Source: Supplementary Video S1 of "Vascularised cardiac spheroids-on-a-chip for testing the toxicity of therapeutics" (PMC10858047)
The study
The authors make spheroids from human iPSC-derived cardiomyocytes, human cardiac endothelial cells and human cardiac fibroblasts (4:2:1, about 3,800 cells each), embed them in microfluidic chips with a network of endothelial cells, and compare them with spheroids kept in suspension or in fibrin gel.

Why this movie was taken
It is one of a set comparing the activity of spheroids in different culture settings. By its number and the supplement, it shows a spheroid in suspension in a low-attachment well, without added chip vasculature, apparently at day 25 of the comparison. The wording leaves it unsure whether that day applies to this movie, and the frames carry no label confirming the culture setting. Untreated; single bright-field view, 10X objective, no fluorescent marker. The paper does not identify the material around the spheroid. Videos were shot at 60 frames per second; the file's playback timing is not stated, and no clock or scale bar is printed.

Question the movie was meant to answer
Does the spheroid show contractile movement at this age, and if so, where and with what rhythm?

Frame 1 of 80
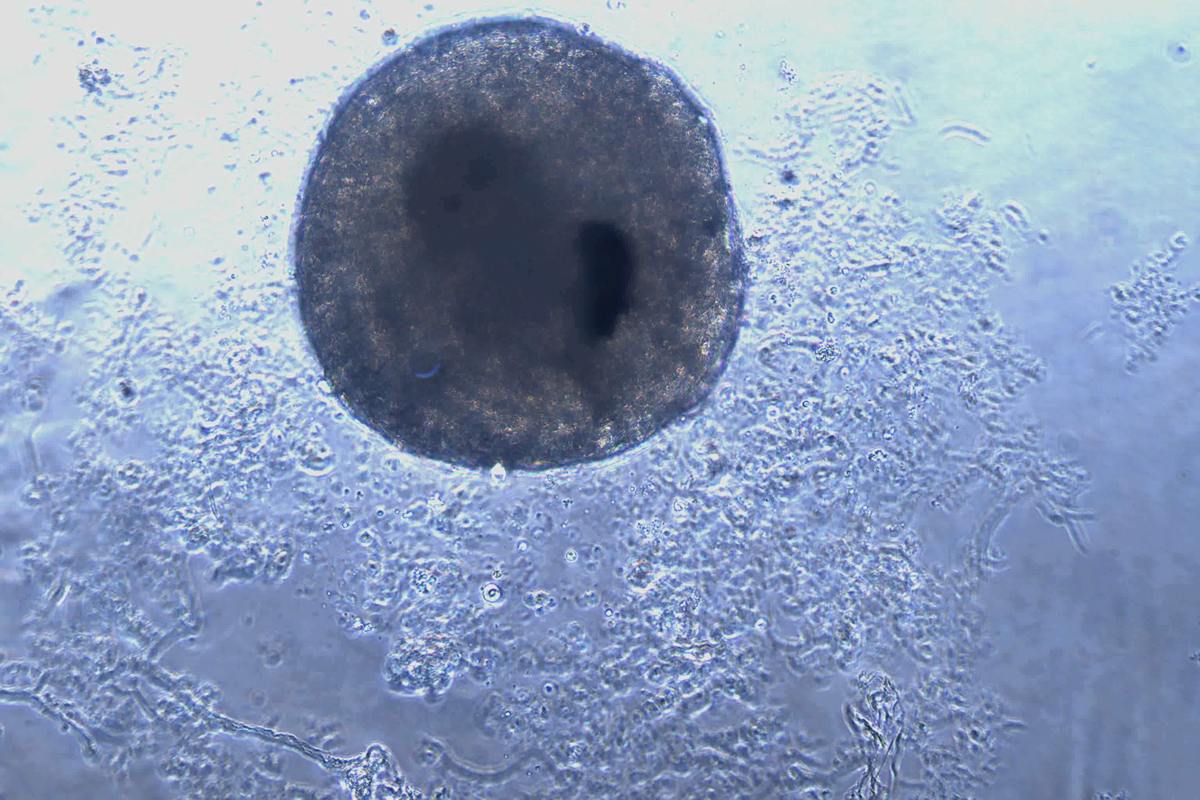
The cardiac spheroid is a self-assembled ball of human iPSC-derived cardiomyocytes, endothelial cells and fibroblasts, which bright-field cannot tell apart here. In such tissue, immature cardiomyocytes typically fire spontaneously. Each action potential admits calcium, which triggers release from the sarcoplasmic reticulum and shortens the sarcomeres, while gap junctions spread excitation between cells. Fibroblasts supply matrix that transmits force, and endothelial cells support the myocytes mainly through secreted signals. The movie tests whether this tissue still contracts, apparently at day 25, and whether it does so as one coupled unit or in patches.

The cells now form a single cohesive tissue, rounded with a smooth, continuous border and a thin, paler rim, which suggests that adhesion and surface tension have compacted it. The interior blocks much more light, with a broad dark zone and one sharply denser patch. Without perfusion, a core this deep could be short of oxygen and contain dead cells, but thickness, packed matrix or trapped debris would also darken it. The granular clumps and strands outside could be shed cells, debris or matrix; the frame cannot identify them. The contractile state is still unknown: beating would show as repeated, recovering displacement of the rim or internal texture, whereas drift would carry the spheroid without recoil.

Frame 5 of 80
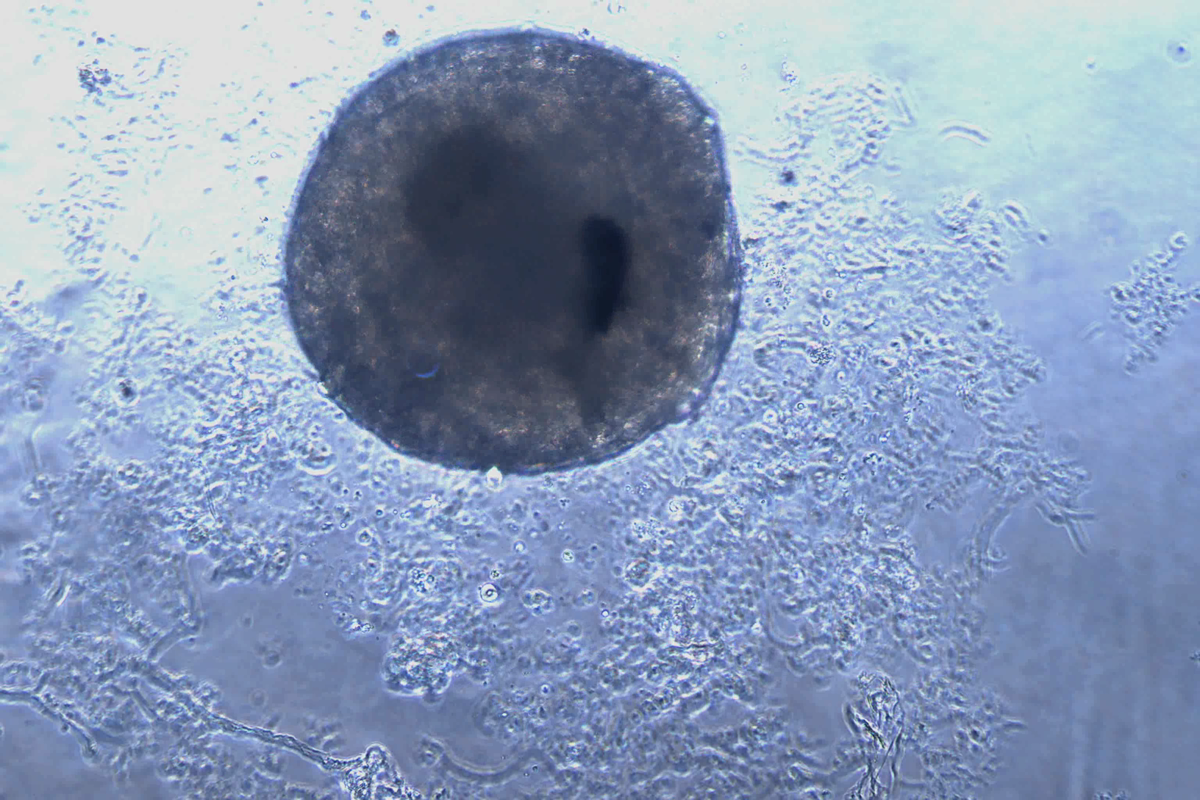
The cardiomyocytes appear to have begun a contraction: after a still period, the spheroid changes shape abruptly over the last two frames. The dense patch, the lower flank beside it and the upper margin move first, and the far flank bulges one frame later. By then the upper margin has moved inward by about 3% of the spheroid's height while the opposite margin pushes outward by less than half as much, so the tissue flattens along one axis and widens along the other by about 2% each. Such unequal displacement argues against stage movement or drift. Material beside the patch-bearing flank is drawn toward the spheroid and material just below slides sideways, by up to a third of the upper margin's movement, while distant debris stays still. On the bulging side nearby material shifts slightly inward as the margin moves outward, so the tissue is probably tugging its surroundings rather than only pushing fluid.

Underneath, an action potential has probably raised calcium and started crossbridge cycling in many coupled myocytes. Because soft tissue is nearly incompressible, shortening in one direction should displace it in others, so a bulging margin need not be relaxing. The upper shoulder is pushed out into a blunter corner and the lower flank near the patch puckers, which suggests uneven force or stiffness. Some texture loss is motion blur or tissue leaving focus. Recoil has not yet appeared, so a full beat and its rhythm remain unproven.

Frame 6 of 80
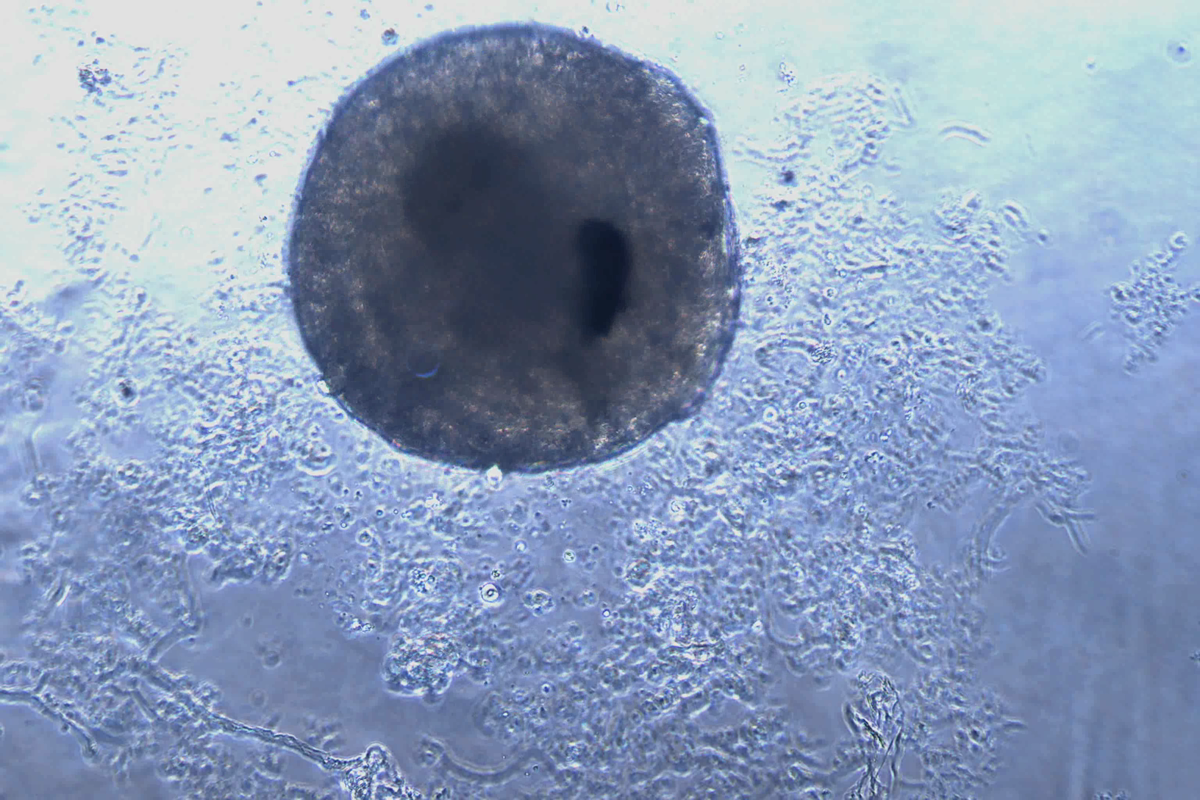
The cardiomyocytes have probably passed peak shortening and begun to relax, because the spheroid is reversing its deformation. The upper margin moves back outward while the flank that had bulged draws inward, each by about two-fifths of its excursion, so the tissue narrows across and lengthens along the axis it had just flattened. The upper shoulder draws back in, and the lower margin undoes about half of its smaller push. The dense patch broadens and recovers about two-thirds of its shift, moving away from the upper margin, so the interior is ahead of the rim rather than being carried along with it.

In cardiomyocytes, relaxation follows as SERCA returns calcium to the sarcoplasmic reticulum and the sodium-calcium exchanger exports some. Crossbridges then detach, and stretched titin, matrix and compressed tissue spring back; any of these could be acting here. A later contraction along a different axis could also push the upper margin out. This is the first recoil, which strengthens the case for a beat, but rhythm needs a repeat.

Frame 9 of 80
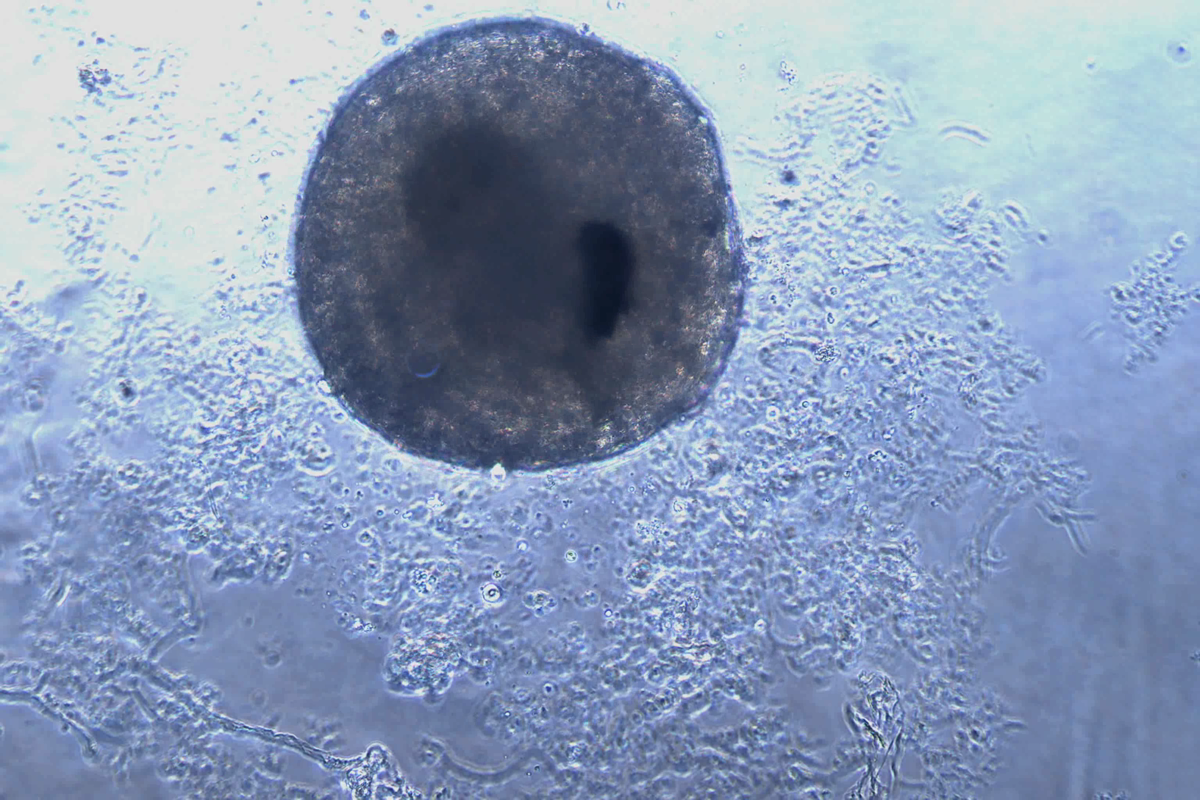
The cardiomyocytes are completing most of their first relaxation, and the spheroid returns almost to its resting form. The upper margin moves outward by more than in the first recoil, the flank away from the dense patch draws in, and the puckered lower flank rounds out. The larger part comes first and the last step is much smaller, so recovery is now slowing. The dense patch and the flank beside it ease back toward their resting positions, and the distant debris stays put, so this is still deformation of the spheroid. The granular texture looks crisper, as expected if the tissue is slowing or returning to focus.

A fast recoil with a slow tail suits cardiac tissue, where falling calcium lets most crossbridges detach and viscous matrix and cell contacts then settle more slowly. Bright-field cannot separate these two. One frame here only repeats its predecessor, so the brief hold should not be read as physiology. One contraction-recoil cycle is now well supported; rhythm still needs a second.

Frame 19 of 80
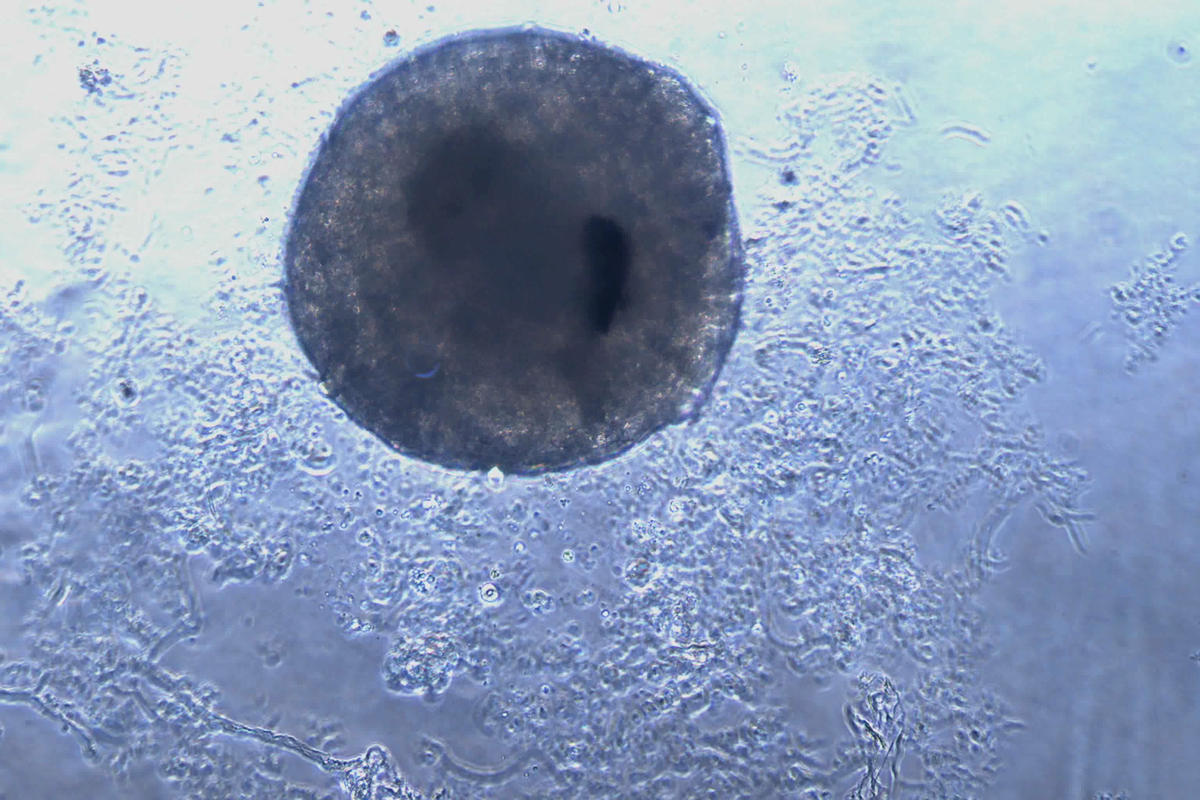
The cardiomyocytes have begun a second contraction after a rest in which the spheroid held its shape almost to the end of the interval. A very slight outward movement of the lower margin comes first, at frame 17. In the last step the upper margin drops inward, the flank away from the dense patch bulges out, the lower margin pushes downward, the upper shoulder is pushed into a blunter corner and the lower flank near the patch puckers. The dense patch narrows and moves toward the descending margin, so the tissue between them is shortening. Material beside and below the spheroid is again drawn along, while the distant debris stays fixed.

This largely repeats the first deformation and nearly matches its size, supporting true beating and suggesting that the same myocytes, stiffness pattern or attachments shape each beat. The full deformations are 14 frames apart, but one interval cannot show regularity, and unknown playback timing prevents a rate.

During the rest, spontaneously active iPSC-derived cardiomyocytes typically depolarise slowly through pacemaker current and calcium cycling, helped by weak inward-rectifier potassium current. One group reaching threshold could then excite its neighbours through gap junctions; that is probable here, but bright-field shows only the resulting movement.

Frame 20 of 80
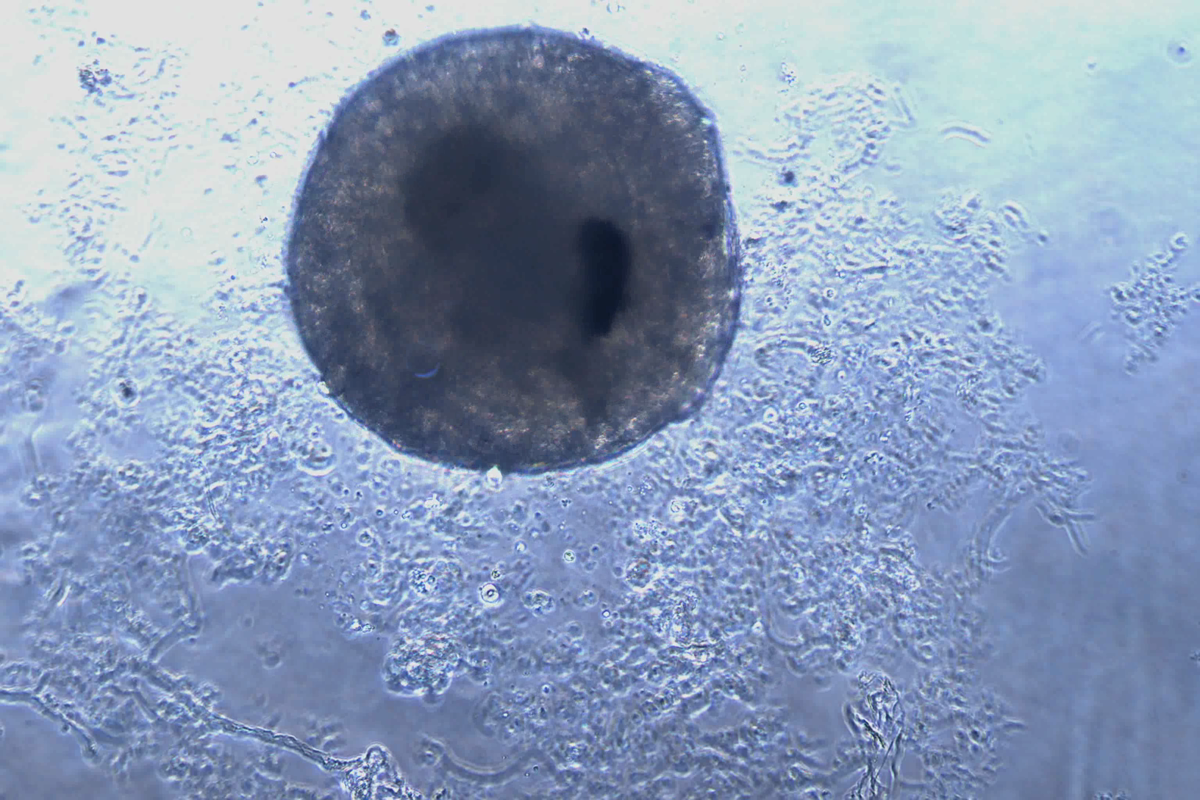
The cardiomyocytes are probably near the turning point of the second contraction, with some of the tissue already recoiling. The flank away from the dense patch, which had just bulged, draws in slightly, and the lower margin retreats a little. The dense patch broadens and its lower end extends away from the upper margin, as in the first recoil. The upper margin has barely risen, however, and the shoulder beside the patch moves slightly inward, so the recovery is not uniform. Smearing of the interior texture suggests that tissue is still moving there.

Such unevenness could arise if calcium falls or crossbridges detach at different times across the spheroid, or if passive regions differ in stiffness. Continued shortening in some regions, or tissue displaced along the viewing axis, could also draw several margins inward together. Bright-field cannot separate these, so the mixed recoil does not show that electrical coupling has failed. A clear outward return of the upper margin would confirm relaxation and complete the second cycle.

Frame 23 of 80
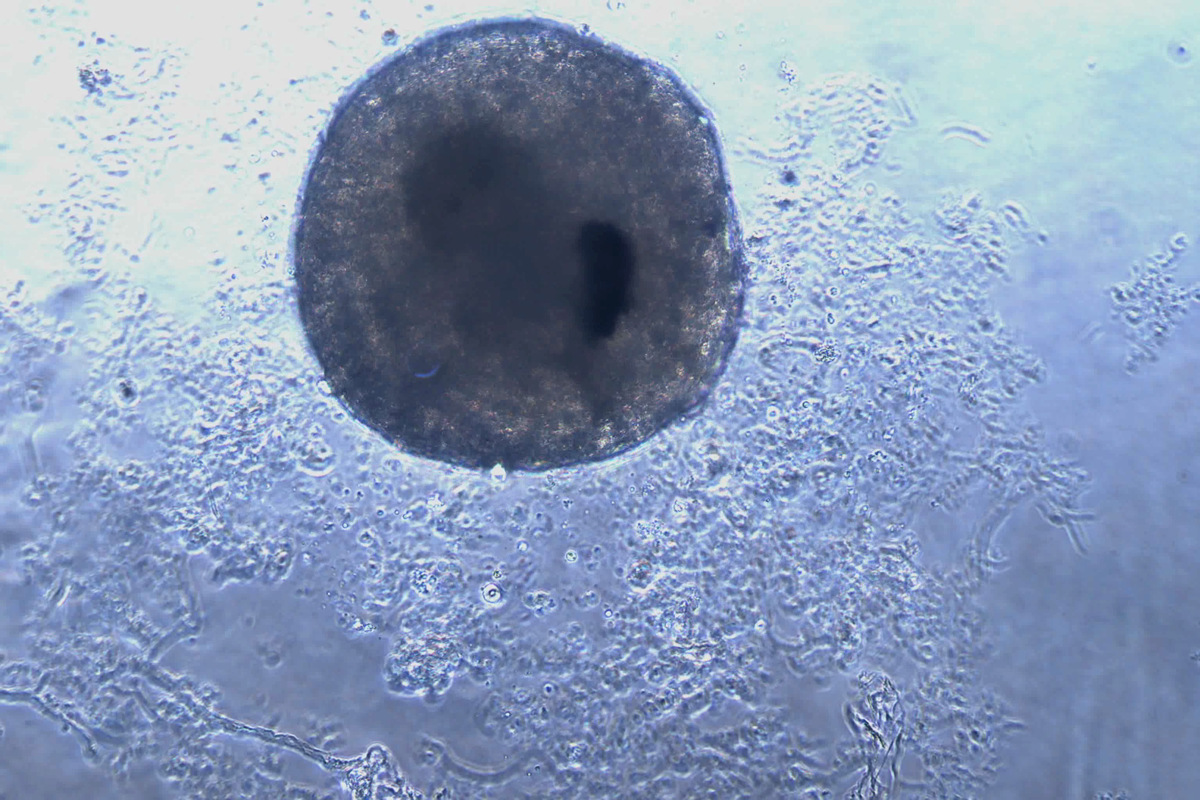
The cardiomyocytes are relaxing from their second contraction, and the upper margin now makes the clear outward return that was missing. Most of this recoil comes in the first step: the upper margin rises, the flank away from the dense patch draws in, and the puckered lower flank smooths out. Later changes are much smaller, and the interior texture sharpens. The dense patch shifts slightly away from the upper margin, so the tissue between them lengthens again.

The same fast recoil and slow tail followed the first beat, which suggests a repeatable process: probably calcium removal and crossbridge detachment, then slower settling of matrix and cell contacts. The upper margin lagged only briefly, so the uneven recoil seen earlier looks more like a short regional delay than lasting separate activity.

A bright bead at the lower margin moves with the tissue, probably through attachment or local fluid flow. Two contraction-relaxation cycles are now supported, but regularity needs a third onset.

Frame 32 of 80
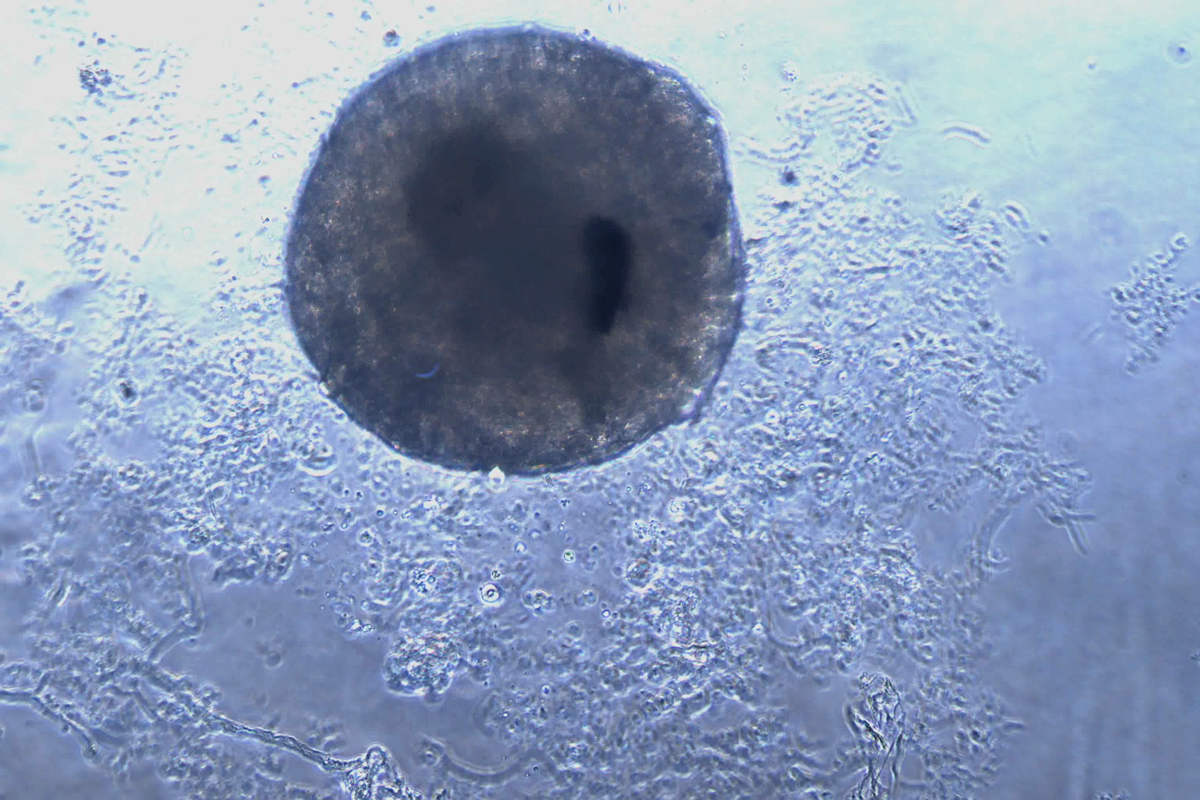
The cardiomyocytes have started a third contraction, after a rest in which the relaxed spheroid held its shape and sharp texture until the final step. The upper margin then drops inward, the flank away from the dense patch bulges, and the lower margin pushes slightly down. The dense patch narrows and shifts toward the upper margin, while the lower flank nearest it puckers again, and the interior texture smears.

This deformation comes 13 frames after the second, against 14 between the first two. The file repeats about one frame in four at a steady cadence, and without these repeats both intervals are 10 distinct frames. Three evenly spaced beats with nearly the same deformation suggest a regular rhythm so far, probably set by one dominant pacemaking group that reaches threshold at a steady pace and recruits its neighbours through gap junctions. The lack of visible twitching between beats fits such coupling, although weak or deep local activity could be missed. Two intervals remain a small sample, and the rate in real time is unknown.

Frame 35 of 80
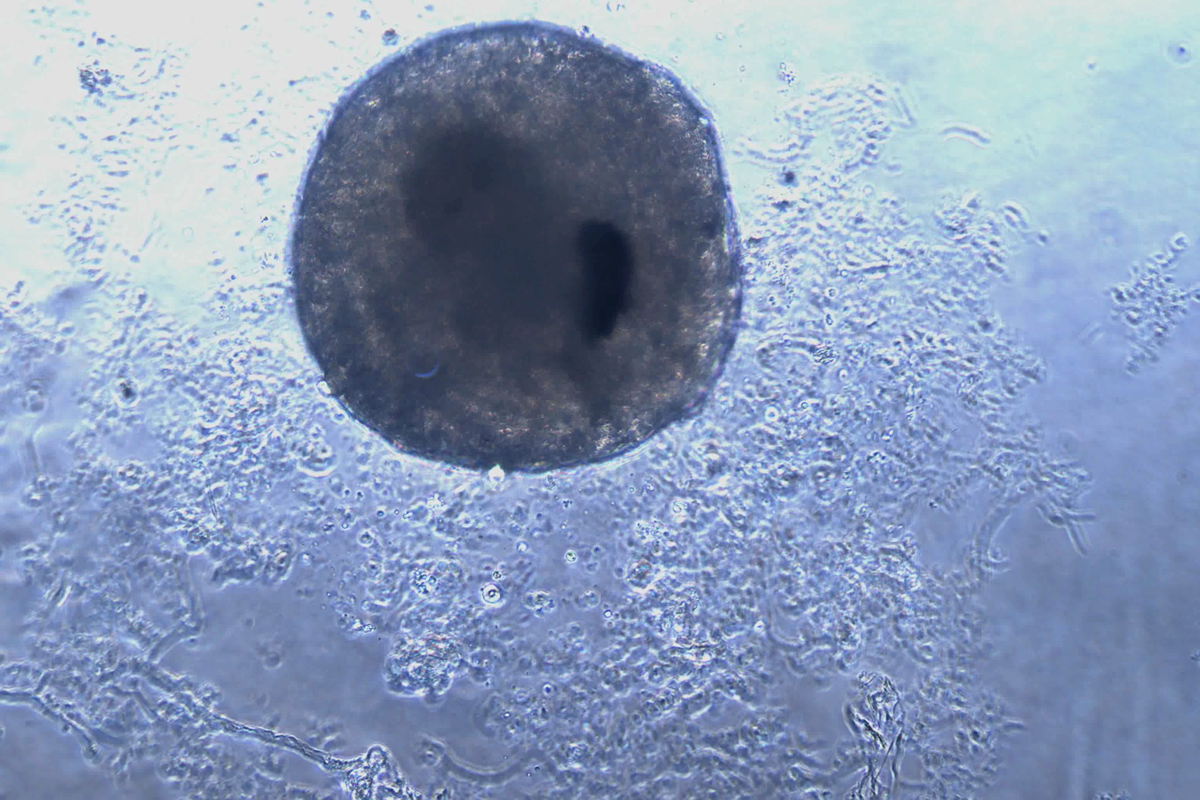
The cardiomyocytes are relaxing from their third contraction, and the spheroid recovers in the same uneven order as before. The flank away from the dense patch draws in slightly and the patch broadens first, while the upper margin stays low. After a repeated frame, a larger recoil lifts the upper margin, draws that flank in further, raises the lower margin a little and smooths the puckered lower flank. The patch's lower end extends away from the upper margin, so the tissue between them is lengthening, and the texture sharpens.

The patch has undone about half of its shift when the upper margin has undone less than a tenth. This lag in two successive beats suggests a stable regional difference, probably in calcium removal, activation timing or passive stiffness, rather than random loss of coupling. Relaxation everywhere would still depend on calcium clearance and crossbridge detachment, with elastic matrix restoring shape. Three contractions with recoil are now supported; a fourth onset would test the rhythm further.

